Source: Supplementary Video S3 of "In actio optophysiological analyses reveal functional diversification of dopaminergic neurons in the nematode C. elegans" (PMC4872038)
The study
The authors built a microscope that keeps a freely moving C. elegans in view on an agar plate, to image calcium in, or shine light on, individual dopaminergic neurons in worms meeting food bacteria.

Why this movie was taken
It is a test of the light-targeting method. Dopaminergic neurons express mCherry (dat-1 promoter; grey here), which marks cell body position; it is not an activity sensor. ChR2/mCherry worms were made in a lite-1(xu7) background; the exact strain filmed is not stated. Weak green light (about 0.4 mW/mm²) covers the whole field; software follows the spots by optical flow, and stronger green light (about 2.6 mW/mm²) is aimed at one cell body, a CEP neuron, to excite its mCherry further. Which spot is the target is not stated. Left and right neurons of a pair may overlap in one spot. Single panel, 20× objective; a printed label reads "Light OFF" at times, presumably meaning the aimed light. The stage follows the worm at 200 Hz and the aim is updated at 31.7 Hz. Frame interval and scale are not given.

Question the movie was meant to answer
Where does the aimed light fall, relative to the chosen cell body and its neighbours, as the worm moves?

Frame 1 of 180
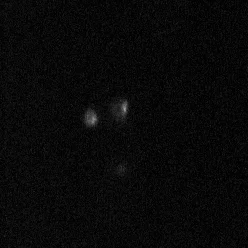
The dopaminergic neurons in this worm's head carry mCherry, so the spots are cell bodies, and their brightness reports fluorophore amount, focus and green excitation, not firing. A hermaphrodite has four CEP neurons, two ADEs and, further back in the body, two PDEs. From other work, these cells are probably mechanosensory: CEP endings lie at the tip of the nose, and together the three classes mediate the slowing of well-fed worms on bacteria (PMC2836364). Working out what one cell contributes means lighting that soma alone while muscle contractions bend and carry the head. Here mCherry serves as the light meter: a soma caught by the stronger beam should brighten over its weakly lit neighbours.

Two bright somata, or overlapped left-right pairs, lie close together, with a much fainter one set well apart. The close two are probably dorsal and ventral CEPs and the distant one probably ADE, which lies further back and would put the tail on that side, though a single frame cannot prove it. One CEP spot is fairly evenly filled; the other has a narrow bright edge beside a dim, diffuse body, most simply a sharp soma overlapping a defocused partner. The two CEP spots are about equally bright and no label or aim marker shows, so nothing yet says that the strong beam is on or which cell it is for.

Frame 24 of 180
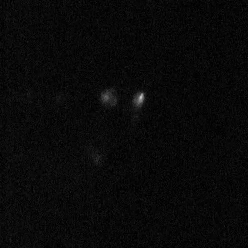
The worm swings its head one way and partly back, as alternating contractions of dorsal and ventral muscle would do, and the dopaminergic somata ride along. The three-spot pattern turns by about 65°, pauses, then reverses by most of that. The two presumed CEP spots keep nearly the same spacing, while the one with the narrow bright part ends nearly a fifth farther from the presumed ADE. The other CEP–ADE distance hardly changes. Most of this lengthening comes once the head reverses, when the moving CEP lies on the outer side of the turn. Neck bending, stretching that side, would explain this, though roll could contribute.

The narrow bright part of that CEP spot turns with the head and stays on its outer side, so it is more likely a sharply focused soma beside a blurred partner than a partial hit by a beam. It brightens by roughly a third while the other CEP spot dims and becomes two-lobed, possibly as its left and right cells separate. With still no sign that the aimed light is on, these gradual, opposite changes fit focus or roll better than light delivery, and the target remains unknown.

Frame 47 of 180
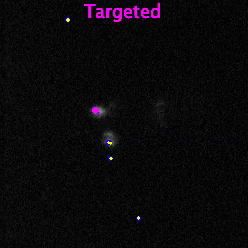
The worm makes a much deeper head turn: the dopaminergic somata swing about 140° the same way before coming back by roughly 15–30°. The turn slows before it reverses, and spacing between the CEP spots shrinks only a little. The brighter CEP lies on the outer side of the turn. Its distance to the presumed ADE stays long while the head rotates fast, then shrinks by nearly a fifth as the turn slows and reverses, as expected if a stretched neck side relaxes. The distance therefore goes with how fast and which way the head is turning, more than with where it points. With the body unseen, a deep head bend and a whole-body turn look alike.

Aiming is marked as "Targeted" from frame 35, on the brighter CEP. Its marker stays on this soma through the end of the turn and the reversal, although toward the edge facing away from ADE. Nearby mCherry does not brighten at the label; both CEP spots look dimmer through the deepest part of the turn. The marker hides the part that matters, so the label may mean only that the cell has been selected, and light delivery remains unproven.

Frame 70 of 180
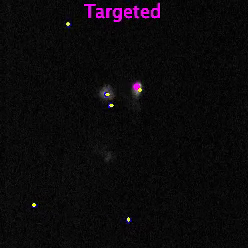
The worm swings its head back through roughly 140°, completing the return that had just begun, then slows and reverses again by about 30–40°. Most of the turn comes early, a rhythm that fits dorsal and ventral neck muscles alternating, though the body remains unseen. The two presumed CEP spots keep nearly constant spacing, so this tissue moves almost as a unit.

The targeted CEP is nearest the presumed ADE during the fast part of the return, when it lies on the inner side, and ends nearly a fifth farther away. Most of that lengthening comes as the head reverses and this CEP passes to the outer side again. This repeats the earlier sequence and so strengthens the reading that the distance follows neck bending. The other CEP–ADE distance changes less and does not shorten in return, so simple stretch of one side and squeeze of the other is not the whole story; roll or shifting focus may contribute.

The aim marker stays on the targeted soma even through the fast turn. That soma's visible mCherry fades and spreads mid-turn, while its neighbour looks as bright or brighter, then sharpens again with a bright edge. Without any sign of strong light, focus or roll is the likeliest cause. Tracking is supported, but selective excitation is not yet shown.

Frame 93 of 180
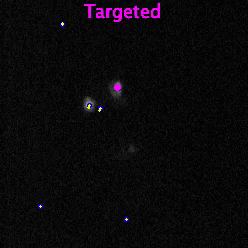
The worm makes another head swing: the two CEP somata turn about 90° together, slow near the turning point, then come back by about 70°, as expected if opposing neck muscles take over in turn. Their spacing barely changes. The targeted CEP ends about 15% closer to the presumed ADE, while the other CEP–ADE distance hardly alters. This shortening begins near the turning point and continues through the return, so it again favours one-sided neck bending, although roll remains possible.

The aim marker stays on the targeted soma through both directions, mostly at its end away from ADE. A dim tail extends toward ADE and persists when motion slows, so it is probably a defocused partner or a process rather than motion blur. The untargeted CEP fades mid-turn, then sharpens and brightens while the targeted soma broadens, which points to focus or roll. Aim is maintained, but selective excitation is still unproven without a light-off comparison.

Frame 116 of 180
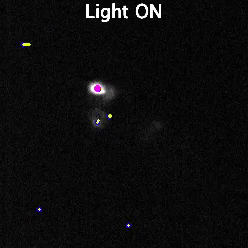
The targeted CEP neuron now receives the strong green light and its mCherry answers at once. The label changes from "Targeted" to "Light ON" at frame 100, and the soma nears saturation at frames 101–103, fades over frames 104–105, and is near saturation again from frame 107 on. The other CEP and presumed ADE show no such gain. Focus alone hardly explains a jump this large that arrives with the light, so "Targeted" probably meant selection without the strong beam.

Meanwhile the head swings about 75° one way, slows, then returns by about 125°, the same alternating rhythm as before light, so no behavioural response is evident. At frame 105, as the soma springs away at the start of the return, it drops to its weak-light level for one frame, while the dim lobe toward ADE, now close to where the marker had just been, is about twice as bright as in frames without strong light. A beam briefly left behind would do both, though focus could contribute.

The light is therefore not cleanly confined to one soma. At first hit the diffuse body beside the soma brightens about fourfold, and during the later hits the lobe toward ADE stays two to three times brighter than before. Some of that is glare, but the excess is larger than on the soma's opposite side. If the body or lobe is the left-right partner, it is probably receiving spill, though much less visibly than the target.

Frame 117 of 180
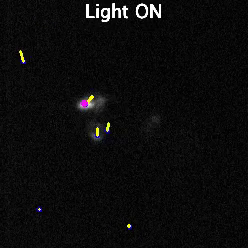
The worm's head moves fast in this single step, and the targeted CEP neuron probably slips partly out of the strong light. All three dopaminergic spots shift together and rotate by about 15–20° with their spacings almost unchanged, so head tissue swings as a unit, driven by neck muscle. The targeted soma moves by more than its own width, and its mCherry drops from near saturation to moderate, though still brighter than the other CEP.

mCherry emits within nanoseconds of excitation, so it reports light delivery without delay. The other CEP moves nearly as far without dimming, which argues against motion blur alone, and bleaching seems unlikely in one step. A beam lagging behind the soma fits best, although a focus shift could contribute. The aim marker is already on the soma, so it probably shows the software's updated position rather than where light fell during exposure. The other CEP does not brighten. The adjoining lobe dims far less than the soma and remains about twice as bright as in frames without strong light; it trails the soma and lies nearer the old aim point, so some light probably still falls on it.

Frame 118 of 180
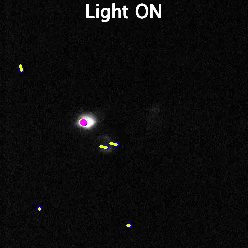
The targeted CEP neuron is back in the strong light. Its mCherry returns from moderate to near saturation in one step, while the other CEP and the presumed ADE are slightly dimmer. Bleached mCherry would not recover this fast, so the previous drop was a brief loss of excitation, probably with some help from focus or roll, rather than lost fluorophore.

The head has not stopped to allow this. Neck muscle swings the three dopaminergic spots another 20° or so with their spacings nearly unchanged, and the targeted soma again moves about its own width. My earlier explanation of a beam simply lagging a fast soma is therefore weaker: perhaps the software misjudged one displacement and then corrected it.

The bright area spans the soma although the marker sits toward the side away from ADE. The dim lobe is no longer distinct and may be hidden by glare, so spill onto a left-right partner remains untested, but the other CEP shows no gain.

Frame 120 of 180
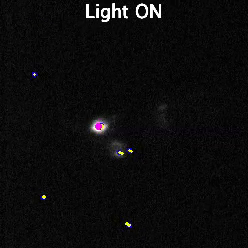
The head's swing has ended, and the targeted CEP neuron drops out of the strong light once more before being caught again. The three dopaminergic spots first shift together by most of a soma width with almost no rotation, then nearly stop; body movement and the stage's correction could both contribute. The targeted soma's mCherry falls sharply with the shift and recovers strongly once movement slows. Meanwhile the other CEP and presumed ADE become slightly clearer and stay so, which argues against general defocus. A beam lagging a moving soma, which I had played down, regains support, although the previous hit during motion shows that displacement alone does not decide it.

During the miss, a faint streak extends from the targeted soma away from ADE, near where the soma had just been. It may be the CEP dendrite running toward the nose, perhaps caught by the late beam, but motion blur is possible. The other CEP's small gain outlasts the miss, so focus or slower motion explains it better than stray light.

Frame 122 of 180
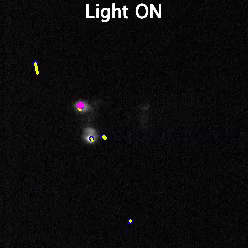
The head turns back, and the targeted CEP neuron loses the strong light for two consecutive frames instead of one. The three dopaminergic spots rotate together by about 20–25° in the opposite direction, with spacings nearly constant, so the swing has reversed. The targeted soma shifts by about two-thirds of its width, then by nearly a full width. Its mCherry falls by more than half at the first step and barely recovers at the second, which fits a beam trailing the moving soma.

The other CEP brightens through both steps and now exceeds the target, while the presumed ADE does not. It is about twice as bright as when the head passed this position on the earlier swing without strong light, and brighter than in any earlier frame. The turn carries this CEP toward the target's earlier position, and a faint haze fills the gap between the two somata, also brighter than before. A late beam spilling onto the neighbour is therefore the likeliest explanation, although its brightest part lies away from the target, so better focus or roll may add to it. Single-cell selectivity fails, or nearly so, for this moment of the turn.

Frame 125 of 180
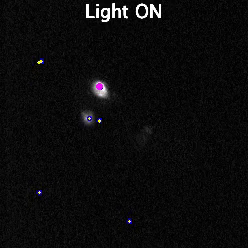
The targeted CEP neuron remains largely out of the strong light while the head swings, and is caught again as its movement slows. Neck muscle, perhaps with body movement, turns the three dopaminergic spots together by about 40°, fastest in the middle, with spacings nearly constant. The targeted soma takes two steps of most of its width and then a shorter one. Its mCherry stays moderate through the first, rises slightly in the second, and nears saturation only in the last, supporting a beam that trails a moving soma.

The other CEP loses nearly half its brightness at the first step and does not regain it when it nearly stops, so motion blur alone cannot explain this. With its gain so brief, the end of spill is the likeliest cause, though focus or roll remain possible.

The recovered bright area reaches past the marker toward ADE but ends short of where the separate lobe lay, which is no brighter than without strong light. It is probably one elongated soma; a close, overlapping left-right partner would look similar.

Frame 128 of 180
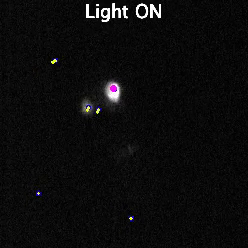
The worm turns its head more slowly and evenly, and the targeted CEP neuron stays in the strong light throughout. Neck muscle, perhaps with body movement, rotates the three dopaminergic spots together by about 30–35° in roughly equal steps, with spacings changing little. The targeted soma moves only a quarter to a third of its width per step, and its mCherry rises slightly to near saturation. This supports a beam that trails the cell but still covers it when each displacement is small, although the earlier hit during a large step remains unexplained.

The other CEP shows no net gain or loss, so no spill reaches it during steady aiming. The lit area remains elongated toward ADE, turning with the head and lying across the soma's path. It is therefore probably tissue rather than motion smear: one long soma, or a left-right partner also receiving light. The movie supports targeting of this site, but not yet of one cell within a pair.

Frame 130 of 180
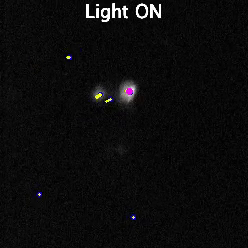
The worm's head keeps turning, and the targeted CEP neuron partly loses the strong light in two stages. Neck muscle, perhaps with body movement, rotates the three dopaminergic spots together by about 25° in two similar steps, with spacings almost unchanged. The targeted soma shifts about half its width each time, more than during the steady hit just before. Its mCherry drops clearly at the first step and falls to a moderate, more even level at the second, still above the other CEP, which gains no clear brightness.

A lagging beam that only partly covers the cell fits this timing. However, a lagging beam should favour the trailing side, and the brighter edge lies on the leading, outer side. The targeted spot also broadens, while the other CEP and presumed ADE look softer, so focus or roll probably contributes. The bright edge beside a diffuse body resembles the pattern before strong light, which again suggests a sharp soma overlapping a blurred left-right partner. Spill onto that partner remains unresolved.

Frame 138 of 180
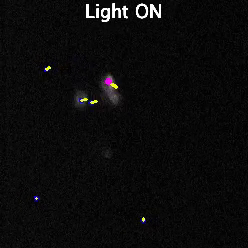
The worm's head completes its turn, and during the fastest step the strong light probably falls on the wrong CEP neuron. Neck muscle swings the three dopaminergic spots by about 15–20° at frame 131, carrying the other CEP almost to where the target had just been. The target's mCherry falls to its weak-light level while the other CEP nearly doubles; one frame later both have reversed, and the target is near saturation again. Focus or roll could mimic one change, but opposite, one-frame changes plus the position match strongly favour spill from a late beam.

The head then returns by roughly 45°, slowly at first, and a bright edge of the target stays lit. The target moves about 15% farther from the presumed ADE while the other CEP–ADE distance stays much the same, as in earlier swings of this direction. From frame 137 the targeted spot stretches into two lobes, as if roll or bending were separating a left-right pair. The lobe toward ADE is dimmer than the soma at first, yet more than twice as bright as in any frame without strong light. At frame 138 the target steps about a soma width away and dims to near this lobe's level, while the lobe keeps its brightness close to the old aim point. This is another probable miss, with light probably left on the lobe.

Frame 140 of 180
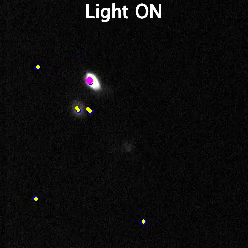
The targeted CEP neuron is caught again by the strong light in two stages, although the head never stops turning. Neck muscle, perhaps with body movement, rotates the three dopaminergic spots by about 15–20° at each step; the CEP spacing holds, while the target moves nearly a tenth farther from the presumed ADE. The targeted soma first shifts by about its own width and brightens partly. It then moves only about a third of its width, because the turn now pivots close to it, and its mCherry reaches near saturation. Delivery therefore seems to depend on how far this soma moves between aim updates, not on head rotation itself.

As the target brightens, the lobe toward ADE fades to a faint haze, and the other CEP gains no lasting brightness. Opposite changes in soma and lobe fit a beam that had fallen partly on the lobe and has now moved onto the soma, though defocus could also dim the lobe. The saturated area is elongated but stops short of that haze, so during a good hit one elongated soma fits better than a lit left-right pair, although glare could hide a close neighbour. Selectivity within the pair thus seems to be better when the aim has caught up.

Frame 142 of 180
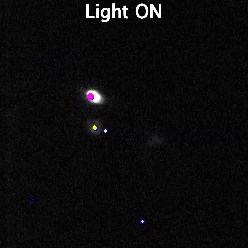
The targeted CEP neuron stays in the strong light while the head keeps turning: its mCherry remains near saturation throughout. Neck muscle, perhaps with body movement, rotates the three dopaminergic spots by about 15° and then slightly less, with spacings almost unchanged. The turn still pivots near the target, which moves less than the other CEP and ADE. Even so, it shifts about half its width and then about two-thirds, distances that accompanied partial misses earlier. My claim that delivery depends on distance per update is therefore too simple; movement direction, the timing of the aim update or focus probably matters too.

The lit area turns with the head instead of stretching along the soma's path, so it is tissue, not motion smear. The haze toward ADE is nearly gone and the other CEP gains nothing, so this hit shows no spill onto that neighbour. A faint extension away from ADE appears at the end, possibly the base of the dendrite toward the nose, though glare is possible.

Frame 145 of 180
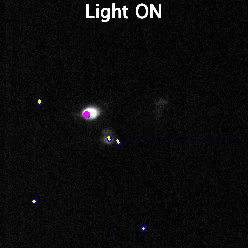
The worm's head keeps turning, and the targeted CEP neuron stays in the strong light throughout. Neck muscle, perhaps with body movement, carries the presumed ADE around the target by about 14° per step, a little over 40° in all, with spacings changing little. The targeted soma itself shifts by only about a third to half its width each time. Its mCherry stays near saturation, apart from a slight weakening on the ADE side during the smallest shift, so small flickers need not mean a miss. Five consecutive hits during a turn now show that rotation alone does not defeat the aim.

The other CEP becomes a little clearer and ends as two unequal lobes, possibly a left-right pair separated by roll. It remains far dimmer than the target, so focus or roll explains this better than spill, though tracking marks cover part of it. The lit area again rotates with the head. A very faint haze persists away from ADE, weakly supporting a dendrite, but the halo now extends toward ADE too, so glare remains possible.

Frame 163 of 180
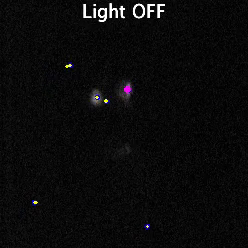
The targeted CEP neuron loses the strong green light, which gives the needed light-off comparison. The label reads "Light OFF" from frame 147; the target's mCherry has begun to fall one frame earlier, is moderate at frames 147–148, and is back in its ordinary weak-light range by about frame 149–151. The other CEP and presumed ADE show no matching drop, so the just-ended steady aim put little extra light on them. mCherry stops emitting within nanoseconds, so the gradual part of the fall reflects focus, roll or light that did not end in one step.

The marker keeps following the soma without the beam, confirming that it shows tracking rather than light delivery. A faint tail toward ADE is again visible, so glare may have hidden a partner or process.

The head turns slightly further, pauses, then swings back by about 110–120°, mostly after frame 154, with no clear behavioural response to light-off. The other CEP meanwhile brightens past the target, as it also did at this stage of a swing before the strong light, so roll or focus fits well; some bleaching of the target cannot be excluded.

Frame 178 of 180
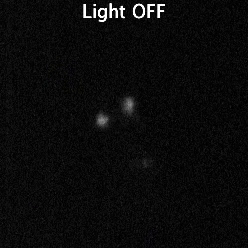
The targeted CEP neuron recovers its ordinary mCherry brightness under weak light alone, so its earlier dimming came mainly from focus or roll, or the marker hiding its brightest part, rather than lasting fluorophore loss. From frame 173, with the marker gone, this soma again shows a narrow bright part over a dimmer body, as before strong light; by frame 178 it roughly matches the other CEP. Slight bleaching remains possible. Near-saturation occurred only with "Light ON", the strongest evidence for delivery, although fast turns could still misdirect it.

The worm keeps swinging its head: the CEPs rotate about 15–20° one way, reverse by about 65°, fastest around frames 168–172, then come back by about 30°. The target moves nearly a fifth farther from the presumed ADE during the fast reversal, then returns as the head turns back, while the other CEP–ADE distance changes less and with no steady pattern. This repeats what earlier swings showed and supports one-sided neck bending, although roll remains possible. The rhythm shows no clear after-effect of light.

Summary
CEP and ADE neurons probably sense bacteria mechanically and, from other work, mediate the dopamine-dependent slowing of well-fed worms on food (PMC2836364). Testing one cell means lighting its soma while muscle moves the head. Here mCherry reports light delivery, focus and fluorophore amount, not firing.

Throughout, the two presumed CEP spots and the fainter presumed ADE swing back and forth, sometimes by about 140°, probably through alternating dorsal and ventral muscle contraction. CEP spacing stays nearly constant. Software follows one CEP in the "Targeted" phase (from frame 35), without obvious extra excitation. Strong light comes on at frame 100; the soma nears saturation at 101–103, drops out at 104–105 and is back by 107. During turns it dims and recovers repeatedly (117–118, 119–125, 129–140), mostly as the beam slips off and catches it again, although focus or roll contributes. Hits are steady at 107–116, 126–128 and 140–145. The light is labelled off from 147, and the soma is back in its weak-light range by about 151; by 178 it roughly matches the other CEP.

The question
The movie answers this partly. During good hits the strong light falls on the chosen CEP soma: only its mCherry nears saturation, and only with "Light ON" (frames 116, 140–145, against 1 and 178). The other CEP and presumed ADE show no matching gain or loss as the light starts or stops. During turns the light trails the soma: brightness falls with the soma's distance from the previous frame's aim marker, not the current one. A late beam very probably reaches the other CEP at frame 131, where it brightens for one frame as the target dims, and probably at 122, when it is brighter than at any other time. Large movement alone does not predict a miss, since frame 118 is a hit. Confinement within a left-right pair is not shown. At 101–103 the diffuse body beside the soma brightens about fourfold. Around 105, 107–117 and 136–139 the lobe toward ADE is often two to three times brighter than in light-off frames, even when the soma itself is missed. Glare explains some of this, but spill onto a partner is likely if these structures are the partner.

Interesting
1. The target CEP's distance to the presumed ADE rises and falls by about 15–20% in five successive swings. It is longest while the head turns fastest one way and shortest while it turns fastest the other way, with no clear lag. The other CEP–ADE distance shows no such pattern. A second recording from the study likewise has one CEP–ADE distance that follows turning and one that does not. If a crawling head follows its own track, turning speed reflects neck bend, so bending may strain tissue around one CEP. CEPs express the stretch-sensitive channel TRP-4 (PMC5370180). Confidence is high for the link with turning, moderate to low for strain: roll could mimic it, and the other side shows no opposite change. Volumetric imaging with the body outline visible would test the strain; adding calcium imaging would show whether it affects activity.

2. CEP spots sometimes split into two lobes or show a sharp part beside a blurred one. The head may roll as it bends, separating left and right partners. Confidence is moderate; labelling one side only, or fast z-stacks, would test it.

3. Head swings continue without a clear change at light onset or offset. Green light may drive ChR2 too weakly (in worms, 540–580 nm leaves ChR2 silent; PMC3463556), or one CEP may not control this rhythm. Confidence is low: one short record, strain unstated, body unseen. Repeated blue-light trials measuring speed and head bending, with no-retinal controls, would separate these.

